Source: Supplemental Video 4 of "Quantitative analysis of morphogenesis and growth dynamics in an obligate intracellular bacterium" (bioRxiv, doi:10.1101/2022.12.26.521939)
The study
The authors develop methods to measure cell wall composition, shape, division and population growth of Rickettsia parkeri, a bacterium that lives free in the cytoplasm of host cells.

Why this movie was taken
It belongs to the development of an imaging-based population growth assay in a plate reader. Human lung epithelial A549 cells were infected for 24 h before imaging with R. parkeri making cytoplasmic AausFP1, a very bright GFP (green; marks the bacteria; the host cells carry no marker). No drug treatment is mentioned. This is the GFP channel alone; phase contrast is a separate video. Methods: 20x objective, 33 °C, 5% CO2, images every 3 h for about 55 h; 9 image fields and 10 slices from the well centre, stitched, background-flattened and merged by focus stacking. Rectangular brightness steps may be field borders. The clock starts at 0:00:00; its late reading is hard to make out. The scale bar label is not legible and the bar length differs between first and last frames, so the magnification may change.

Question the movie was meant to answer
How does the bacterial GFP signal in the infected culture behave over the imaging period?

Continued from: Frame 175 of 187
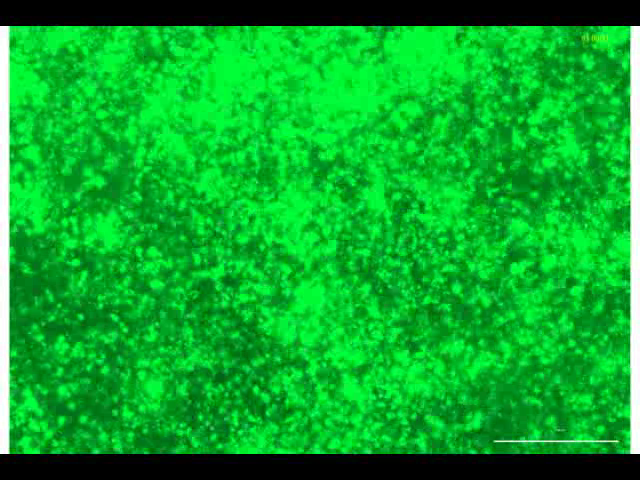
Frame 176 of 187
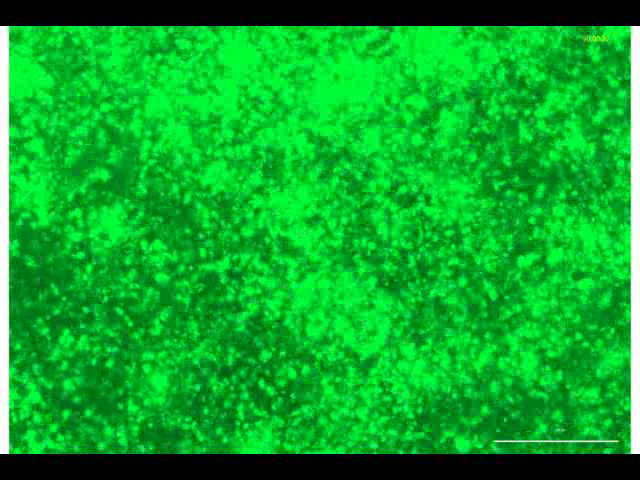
The infected remnants are still being rearranged rather than regrowing, in what is probably one new 3 h image (about 90 h on the clock, 114 h after infection; the digits remain smeared). The narrow AausFP1 patch right of centre disappears, which again fits drifting material. In the lower central column, the compact bright spot loses its solid core, and a broader, softer patch now covers it and extends to its right. Grainy clumps also brighten along the upper margin of the lower right gap. Bacteria that take hours to double and must spread cell by cell would probably not cause such changes in one step. A loosening host remnant, or detached material settling over it, is more likely, so I was probably too confident in treating this part of the column as stable.

The left-hand cluster, the crescent above it and most top bright blocks stay in place, so much of the residue still looks attached. Overall AausFP1 changes little, consistent with a late plateau of remnants and persistent GFP, although compression prevents judging small losses.

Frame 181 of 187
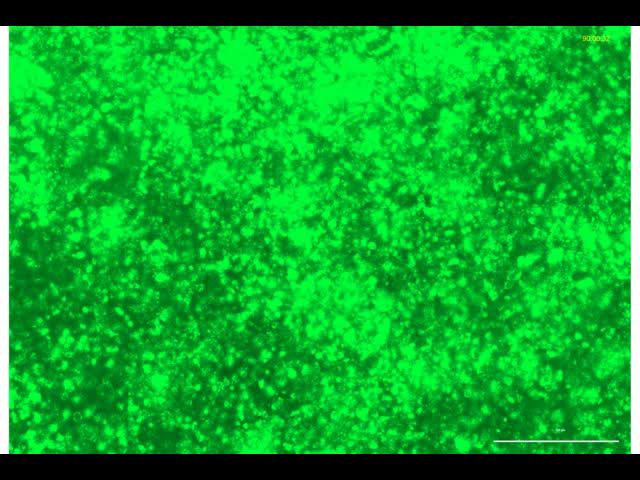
The infected culture does not visibly change here. The clock now clears to 90 h (114 h after infection), and the same AausFP1 clumps and gaps stay in place, so this is the same 3 h image with compression lifting. The finer grain across the lower left is not new host break-up or bacterial growth.

The clearer view shows what the spent monolayer still holds. Between the larger clumps on the lower left, many small rounded bodies and fine specks remain over a dim haze, probably host fragments and scattered bacteria. The patch in the lower central column is grainy, with several bright clumps, so the softness I described was at least partly compression. That makes a loosened or spread host remnant somewhat more likely than out-of-focus drifting material, though settled debris could look similar. The late AausFP1 plateau stands, but whether it includes any living bacteria cannot be judged.

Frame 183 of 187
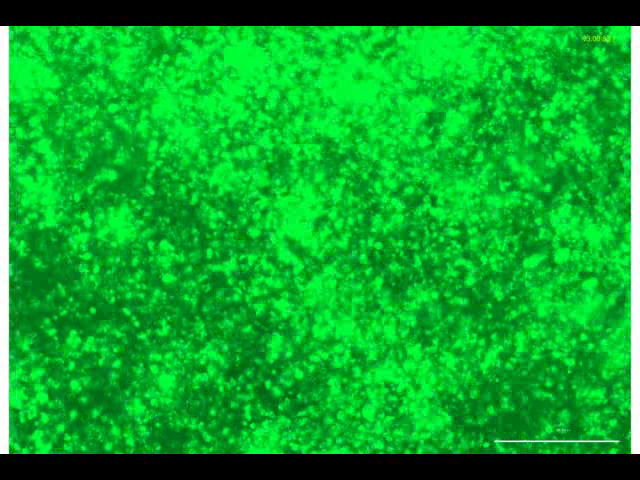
The infected culture still rearranges its remnants in one new 3 h step, to about 93 h on the clock (117 h after infection; the digits are smeared). The patch in the lower central column loses most of its solid AausFP1. Because it formed and thinned within two images, loosely held or settled material now looks as likely as the spread host remnant I favoured.

At the lower right, the grainy clumps along the upper margin of the dark gap fade again, returning the margin close to its 87 h level. This undoes a one-image brightening, so it fits loose material passing or resettling better than fresh loss of attached hosts. A pair of compact bodies just above persists with only the small shift shared by the left-hand cluster, so displacement does not explain the fading. Meanwhile, a smooth patch appears near the right edge, more like drifting debris than regrowth.

The crescent and top blocks largely remain, and phase contrast of the lower centre shows the same round cells still in place. With local gains and losses both present, the late AausFP1 plateau seems to reflect turnover of loose debris over fixed remnants more than bacterial division, though compression hides small changes.

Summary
*Rickettsia parkeri* multiplies only in living host cytosol, so growth depends on the A549 cells it eventually damages. Phase contrast of the lower centre of the same culture shows that these hosts form strands and clusters with bare gaps, not a closed monolayer. At 0 h on the clock (24 h after infection), bacteria appear as a few AausFP1 points and faint clusters. By 12 h these are widening foci, and from about 18 h they brighten, spread along the host strands and merge. Division and actin-driven entry into touching neighbours, known from other work, probably explain this, though neither is resolved here.

From about 48 to 60 h the hosts in the phase view round up and scatter into the gaps, while AausFP1 fills those same gaps. The signal turns over at about 57 h. It then dims, first on the left, by 66 h across most of the field, and later in the upper centre. The round cells mostly stay in place, so in that view the dimming is loss of bacterial signal, haze or both, rather than departure of hosts. From about 81 to 93 h change is slow and local, with drifting patches over fixed remnants. AausFP1 stays far above its starting level, which does not show that the remaining bacteria are alive.

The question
The movie answers this well for the rise and partly for the rest. The bacterial GFP signal starts low and patchy (frame 1) and grows close to exponentially from about 27 to 42 h, doubling every 5 to 6 h on the display scale once local background is removed (frames 50–85). It peaks at about 57 h (frames 110–115), falls at a roughly steady pace to about 78 h (frames 116–157), then declines slowly toward a high residual level (frames 158–187). Peak height and true plateau are not measurable, because about 1% of the image is at the display ceiling at 42 h and nearly half at the peak. A sister culture with dimmer GFPuv, which does not saturate, peaks at about 54 h, dips and then holds steady, so the turnover is probably real. The clock passes 90 h although the methods state about 55 h; the useful growth phase ends near 55 h. The early rise supports using GFP as a growth readout. From about 48 h host rounding changes the signal's distribution, and the late signal includes debris.

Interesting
1. Host rounding comes before the loss of signal. In the lower centre, packed hosts are round by 51 to 54 h and nearly all by 60 h, yet AausFP1 in some of these packs stays solid until about 69 h. High confidence in the order within that view, low elsewhere. Whether bacteria, nutrient depletion or other culture stress rounds the hosts is open, because no uninfected culture is shown. Test with an uninfected control, a host death dye and medium replacement.

2. The dark areas beneath the arch and at the near corner of the region to its right were host-free gaps. They filled as round cells entered, so late filling there is displacement rather than infection of resistant cells. High confidence for these areas, moderate for the rest of the dark region, which phase contrast does not cover. Test with whole-field phase contrast and a host membrane marker.

3. Bright compact bodies outlast the turnover by a day or more. They may hold viable bacteria or only stable GFP. High confidence that signal persists, none about viability. Test by comparing GFP with plaque-forming units and genome copies over time, or with a short-lived GFP.

